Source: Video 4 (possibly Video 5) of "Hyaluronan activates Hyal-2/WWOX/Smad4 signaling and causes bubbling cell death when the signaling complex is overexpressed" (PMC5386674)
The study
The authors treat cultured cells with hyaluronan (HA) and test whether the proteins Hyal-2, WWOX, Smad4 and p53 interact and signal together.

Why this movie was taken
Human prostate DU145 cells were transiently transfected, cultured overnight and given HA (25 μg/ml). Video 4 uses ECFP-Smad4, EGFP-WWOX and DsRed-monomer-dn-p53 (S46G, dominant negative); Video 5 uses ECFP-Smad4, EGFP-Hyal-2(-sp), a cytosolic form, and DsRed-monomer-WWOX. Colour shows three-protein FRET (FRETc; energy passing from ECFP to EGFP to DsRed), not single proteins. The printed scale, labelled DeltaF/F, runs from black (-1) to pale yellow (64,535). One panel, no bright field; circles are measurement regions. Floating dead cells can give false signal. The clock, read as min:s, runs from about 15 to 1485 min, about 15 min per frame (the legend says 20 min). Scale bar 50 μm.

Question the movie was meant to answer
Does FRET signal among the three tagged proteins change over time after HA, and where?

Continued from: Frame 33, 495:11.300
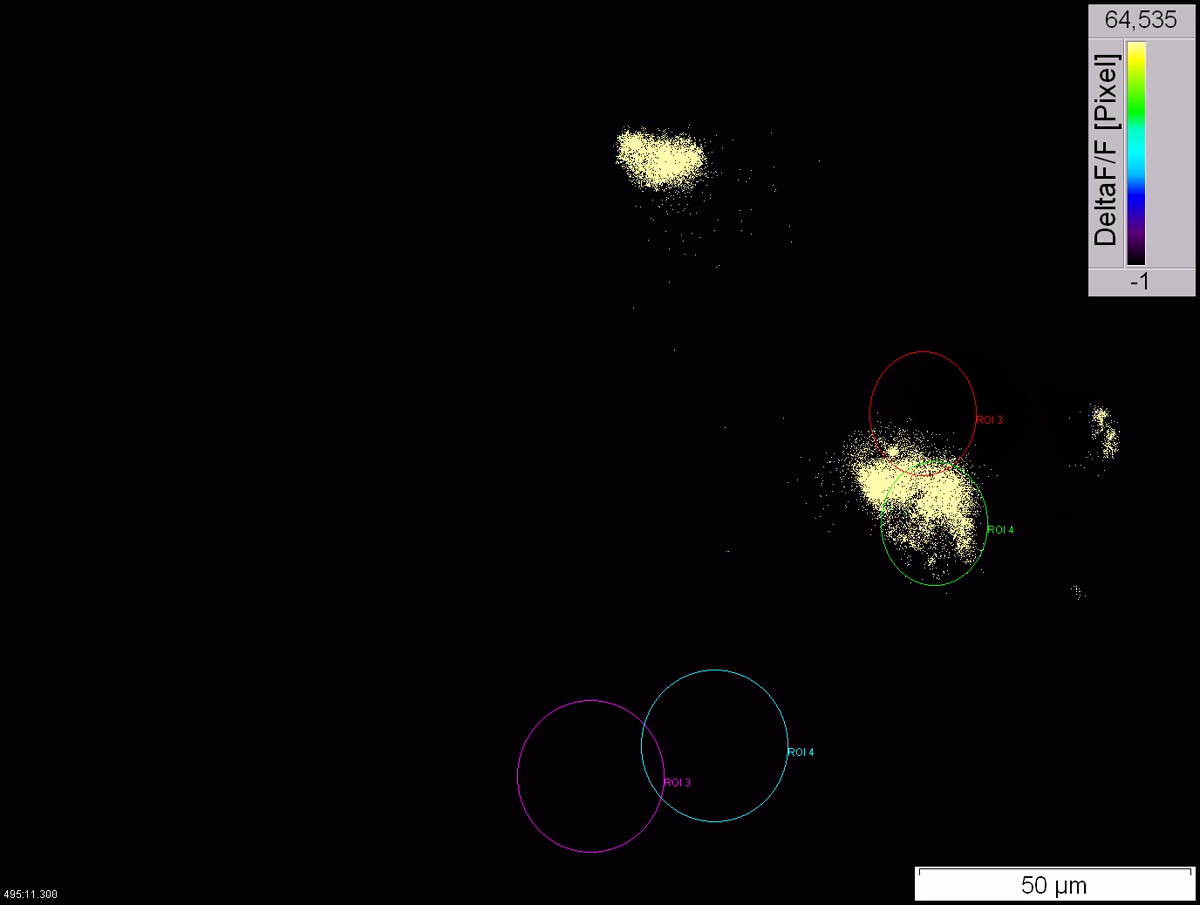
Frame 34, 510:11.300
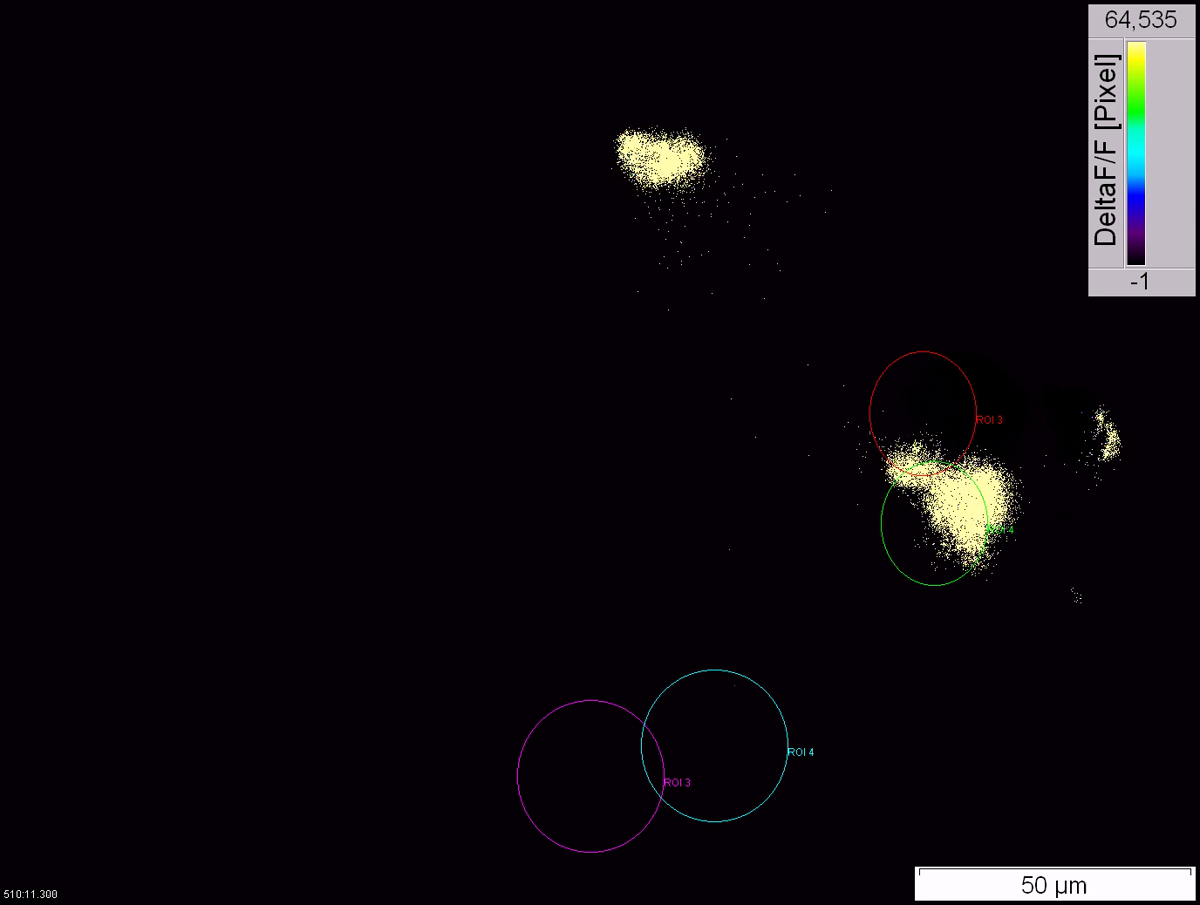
The trio-bearing cell or group now moves as a body, shifting about 6–7 µm sideways within 15 min. The broader arm that had entered the lower neighbouring region becomes the new main mass, dense and without gaps, and overshoots that region's far edge. The lobe that was the dense rear shrinks to a small, sparser tail bridging the two regions, and the looser arm on the near side disappears. This fits a cell pulling its contents into one protrusion and retracting its rear, or two touching cells moving past each other.

The filled gaps suggest thickening or overlap rather than stable excluded organelles, although new Smad4–WWOX–dn-p53 binding could contribute. The lower region loses signal on one side while gaining density on the other, so its average could hide this movement. The trailing-edge focus is no longer distinct, so it was probably not a lasting aggregate there.

The isolated two-lobed body and outlying fragment barely change, and the other two regions remain dark.

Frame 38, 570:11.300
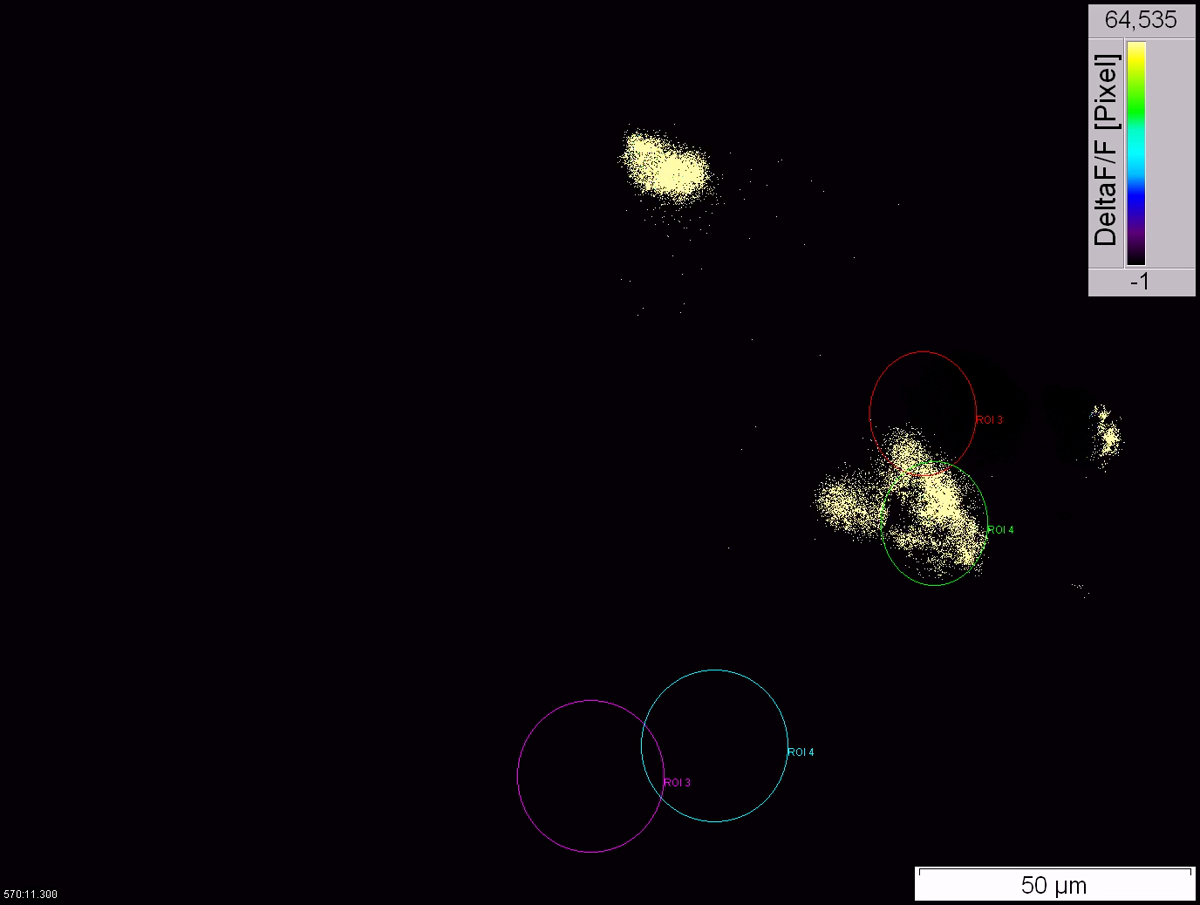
The trio-bearing cell or group reverses its sideways shift and spreads open. Its outer lobe pushes out another 2–3 µm by 525 min, narrows slightly by 540 min and is gone by 555 min, pulling that edge back 7–8 µm, while sparser material fills the lower neighbouring region. By 570 min this material loops around dark gaps, so the earlier compact state was reversible; thinning, separating lobes or excluded organelles could all open such gaps. The small tail also edges about 2 µm into the upper region.

On the opposite side, loose specks at 555 min become a patch about 12 µm wide by 570 min, linked to the group by a sparse bridge. A re-extended protrusion or a neighbouring cell moving in fits best; a detached cell drifting into focus is also possible. Because loss and gain occur together, redistribution can explain the signal without new Smad4–WWOX–dn-p53 binding.

The isolated two-lobed body tilts after 555 min, its lobes still joined, as a loosely attached body might. The other two regions remain dark.

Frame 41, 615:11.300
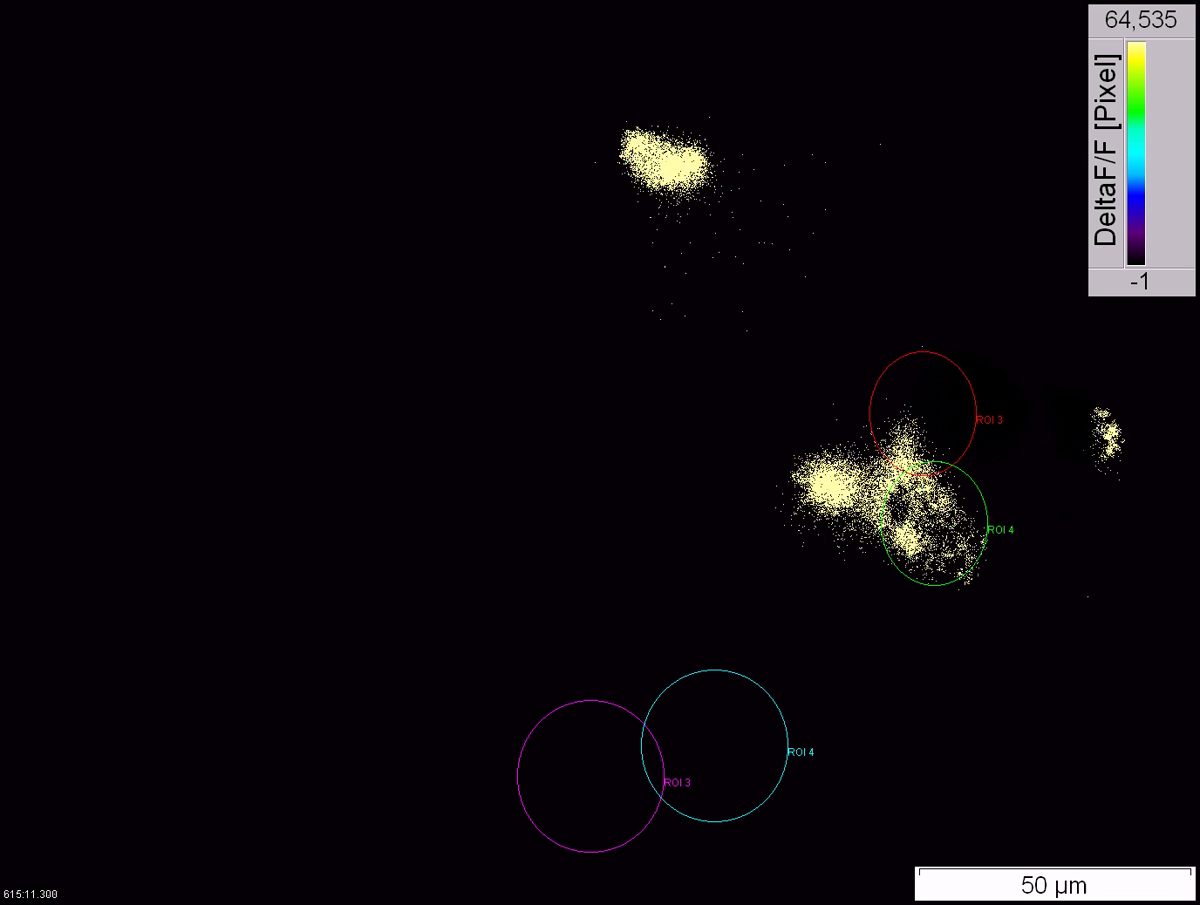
The trio-bearing group is shifting its weight out of the lower neighbouring region and toward the side patch. Within that region, the dense upper lobe breaks up by 585 min, material spreads toward the lower part, and by 615 min most of it has thinned to a sparse mesh around one focus about 5 µm wide. Meanwhile the side patch moves about 4 µm outward and away from the lower region, mostly after 585 min, becomes denser and rounder, and keeps a broadening bridge to the group. Its advance while attached weakens my drifting-cell alternative and favours a protrusion filling with cell contents or an attached neighbour contracting.

Thinning of the cell could account for the falling signal, but dissociation of Smad4–WWOX–dn-p53 complexes is also possible; the saturated scale prevents comparing loss with gain. A dark gap of about 4 µm remains on the group's inner side, small for a whole nucleus, so a vacuole or a space between lobes is likelier. The isolated body barely moves, and the other two regions remain dark.

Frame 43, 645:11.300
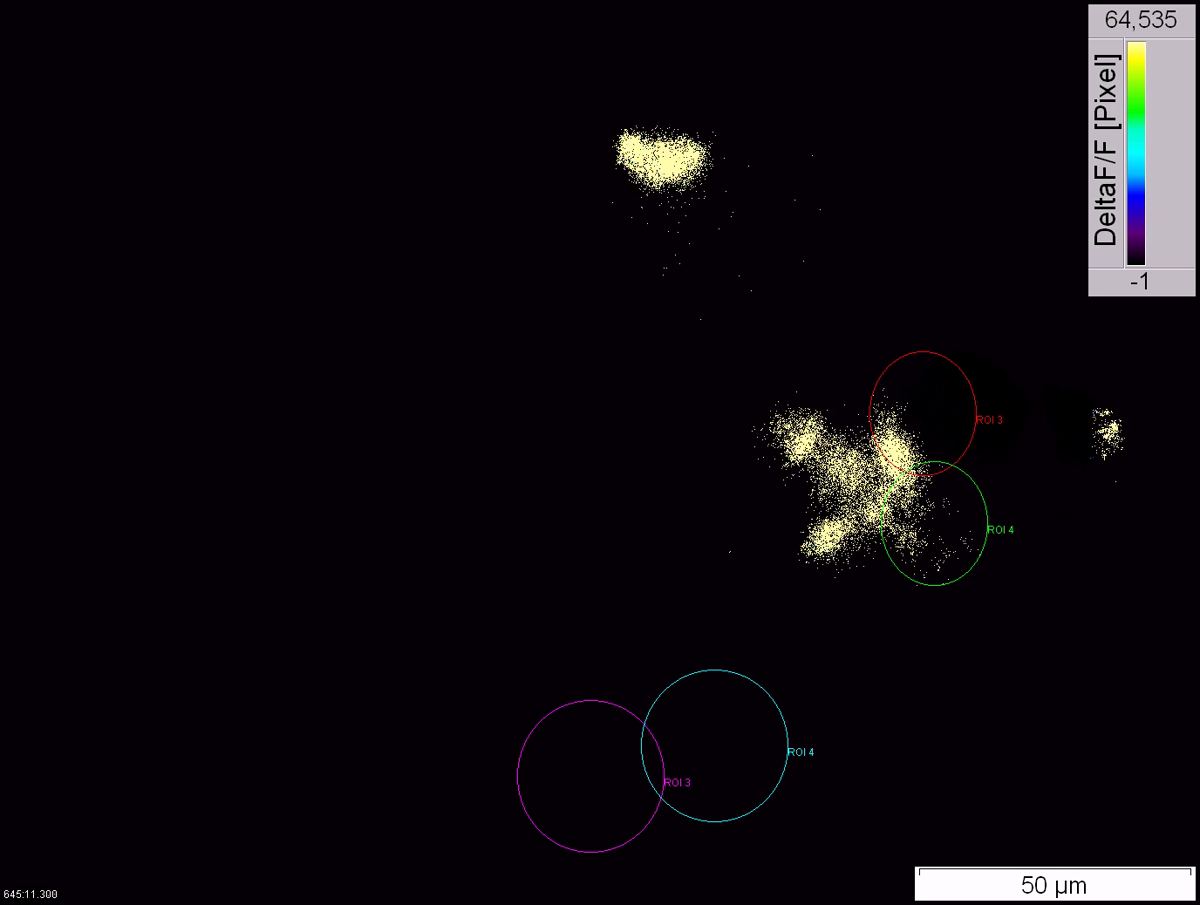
The trio-bearing group finishes pulling out of the lower neighbouring region and rebuilds itself beside it as a spread body with several arms. By 630 min, the mesh in that region has largely thinned, while sparse material fills a broad area between the side patch and the group. By 645 min this area has resolved into a central body with two separate lobes. The side patch, about 9–10 µm from its earlier place, forms one; the other, about 8 µm across, condensed from sparse material after 630 min. A third, dense lobe builds at the edge of the upper region.

Several protrusions from one cell, or a few adherent cells rearranging, could produce this; blebbing of a stressed cell is also possible. The closed dark gap favours a space between lobes over a lasting vacuole. Opposite changes in the two regions again fit redistribution, although local Smad4–WWOX–dn-p53 binding or dissociation could contribute.

The isolated body and outlying fragment shift little; the other two regions remain dark.

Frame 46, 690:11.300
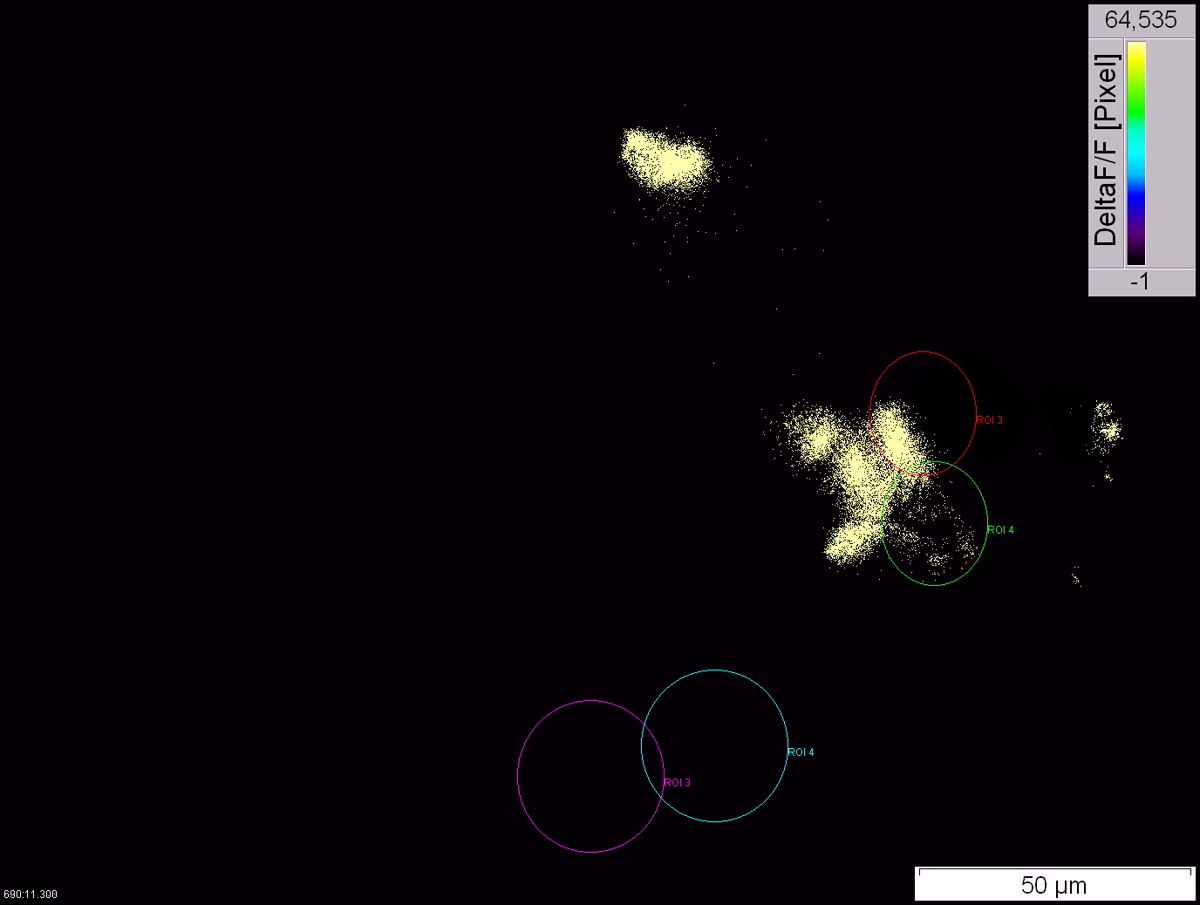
The trio-bearing group is now contracting rather than spreading: its arms persist, but they draw inward and thicken. The lower lobe moves about 4 µm and the side patch about 3 µm toward the group, while the central body between them becomes narrower and denser. The lobe in the upper region also fills in and lengthens about 2 µm farther into it. Persistence of the arms over 45 min weakens the blebbing alternative and favours protrusions under tension or attached neighbouring cells. Tighter packing or thickening would concentrate the tagged proteins, so the denser signal need not mean new Smad4–WWOX–dn-p53 binding.

In the lower region, the remaining arm near the group thins. A small clump there at 675 min is dispersed by 690 min, while sparse clusters collect toward the far side, perhaps as thin cytoplasm, vesicles or residues left by retraction. Small specks also appear below the outlying fragment, possibly shed material. The isolated body scarcely changes, and the other two regions remain dark.

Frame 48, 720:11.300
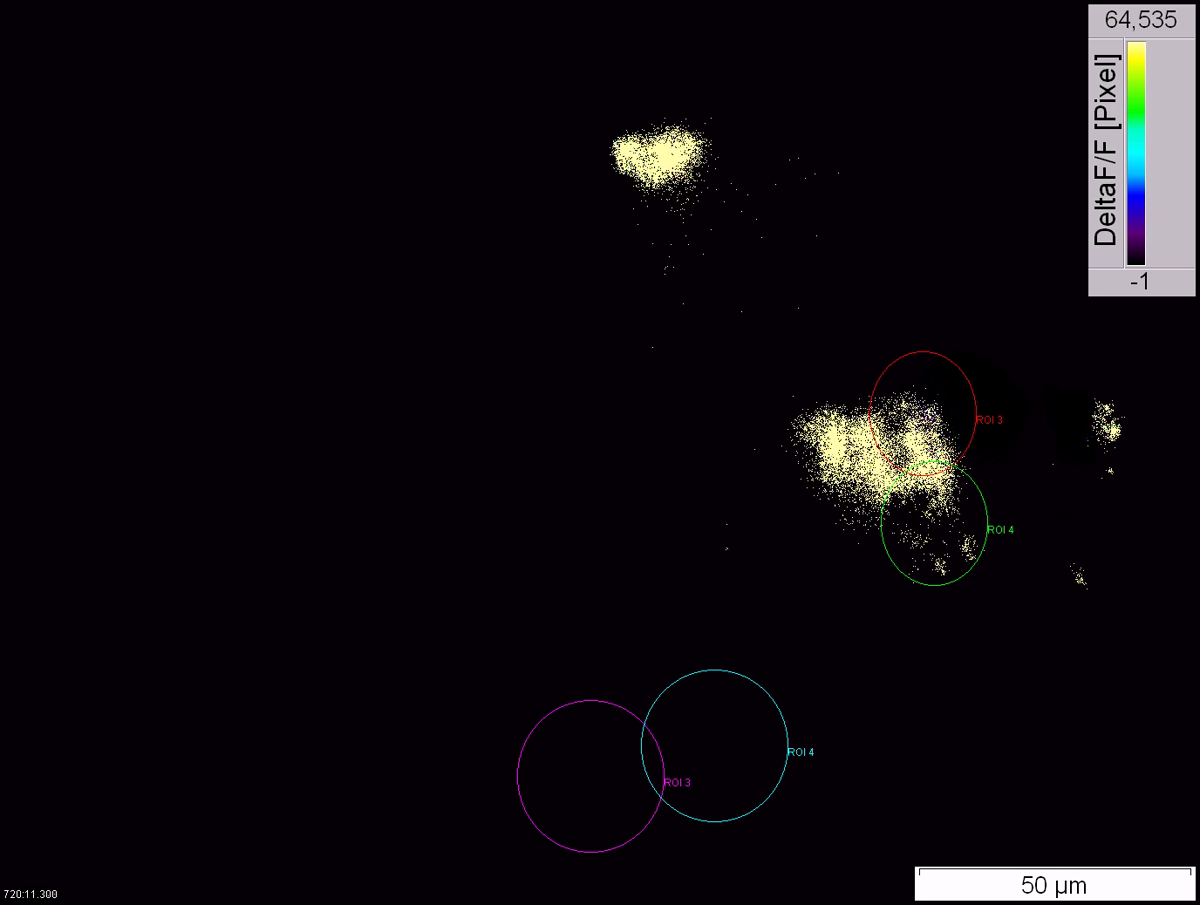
The trio-bearing group pulls in its lower arm and gathers its lobes into one broad body. The arm becomes sparser and shorter by 705 min and is almost gone by 720 min, while the side patch moves about 3 µm inward and fuses with the central body. Retraction fits an arm under tension. The separate-neighbour idea weakens for the lower lobe, though a cell sliding over or under the group could look similar.

The opposite lobe loosens and spreads about 5 µm across the upper region and slightly into the lower one. A few low values appear there, close to where the original patch lay. Cell material returning to ground with a higher baseline would read low, so this supports movement over loss of Smad4–WWOX–dn-p53 binding.

In the lower region, the sparse mesh resolves into small clumps 2–3 µm wide, probably retraction residues or vesicles. The isolated body tilts but stays two-lobed; the other two regions remain dark.

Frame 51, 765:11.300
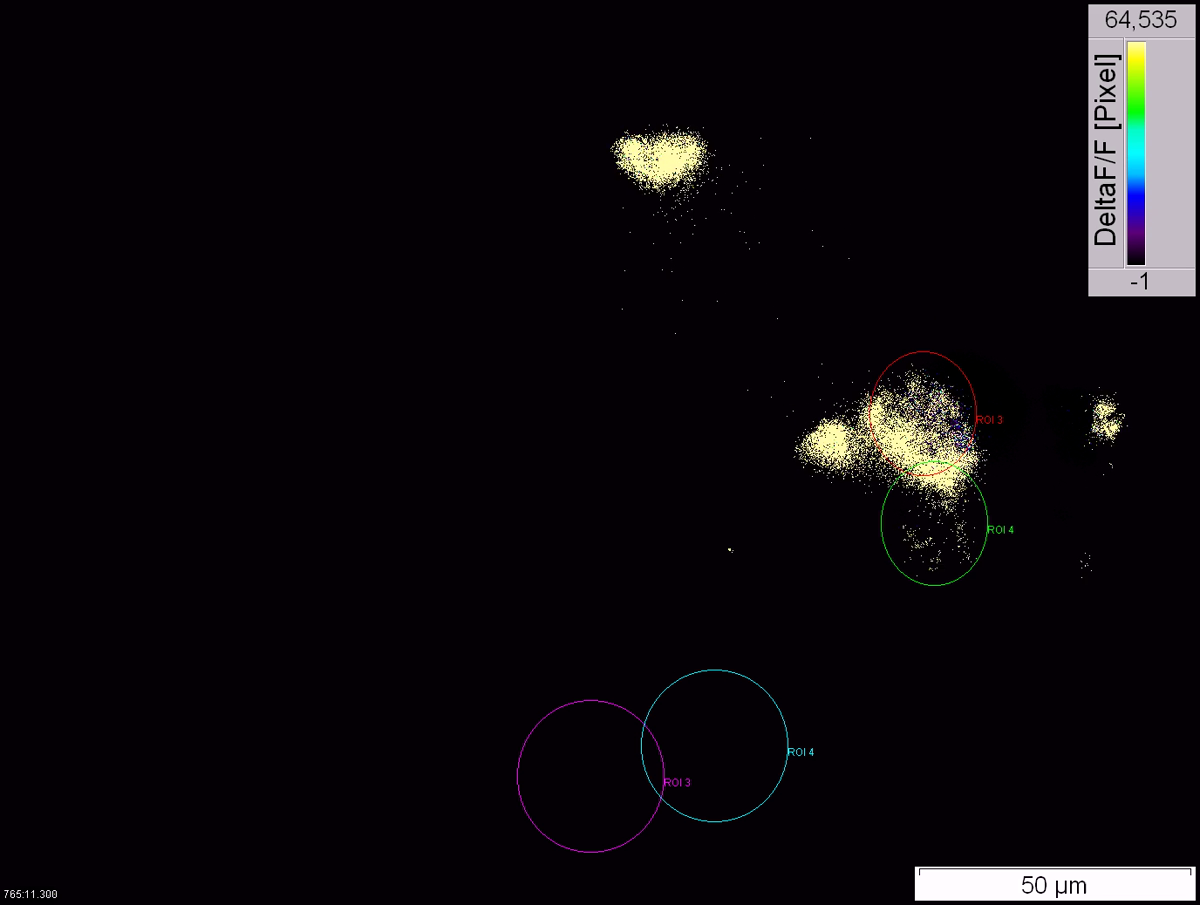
The trio-bearing group splits its mass into two: the main body withdraws into the upper measured region and leaves the side patch behind as a rounded, dense lobe about 10 µm across. The lower flank of the central body empties by 735 min, and a waist forms and thins to sparse material by 765 min. The side patch hardly moves, so the separation comes mainly from the main body pulling away. My description of the patch as fused was premature; an adherent neighbour or a tethered lobe fits better, while unequal division cannot be excluded.

The main body advances about 3–4 µm farther across the upper region, and low values multiply near its outer edge, where the original patch lay. This supports reoccupation of high-baseline ground, although weaker Smad4–WWOX–dn-p53 proximity there is possible.

A thin arm reaches into the lower region by 750 min, then retracts, and the clumps there disperse, as residues or vesicles might. The isolated body stays put as its notch shallows; the other two regions remain dark.

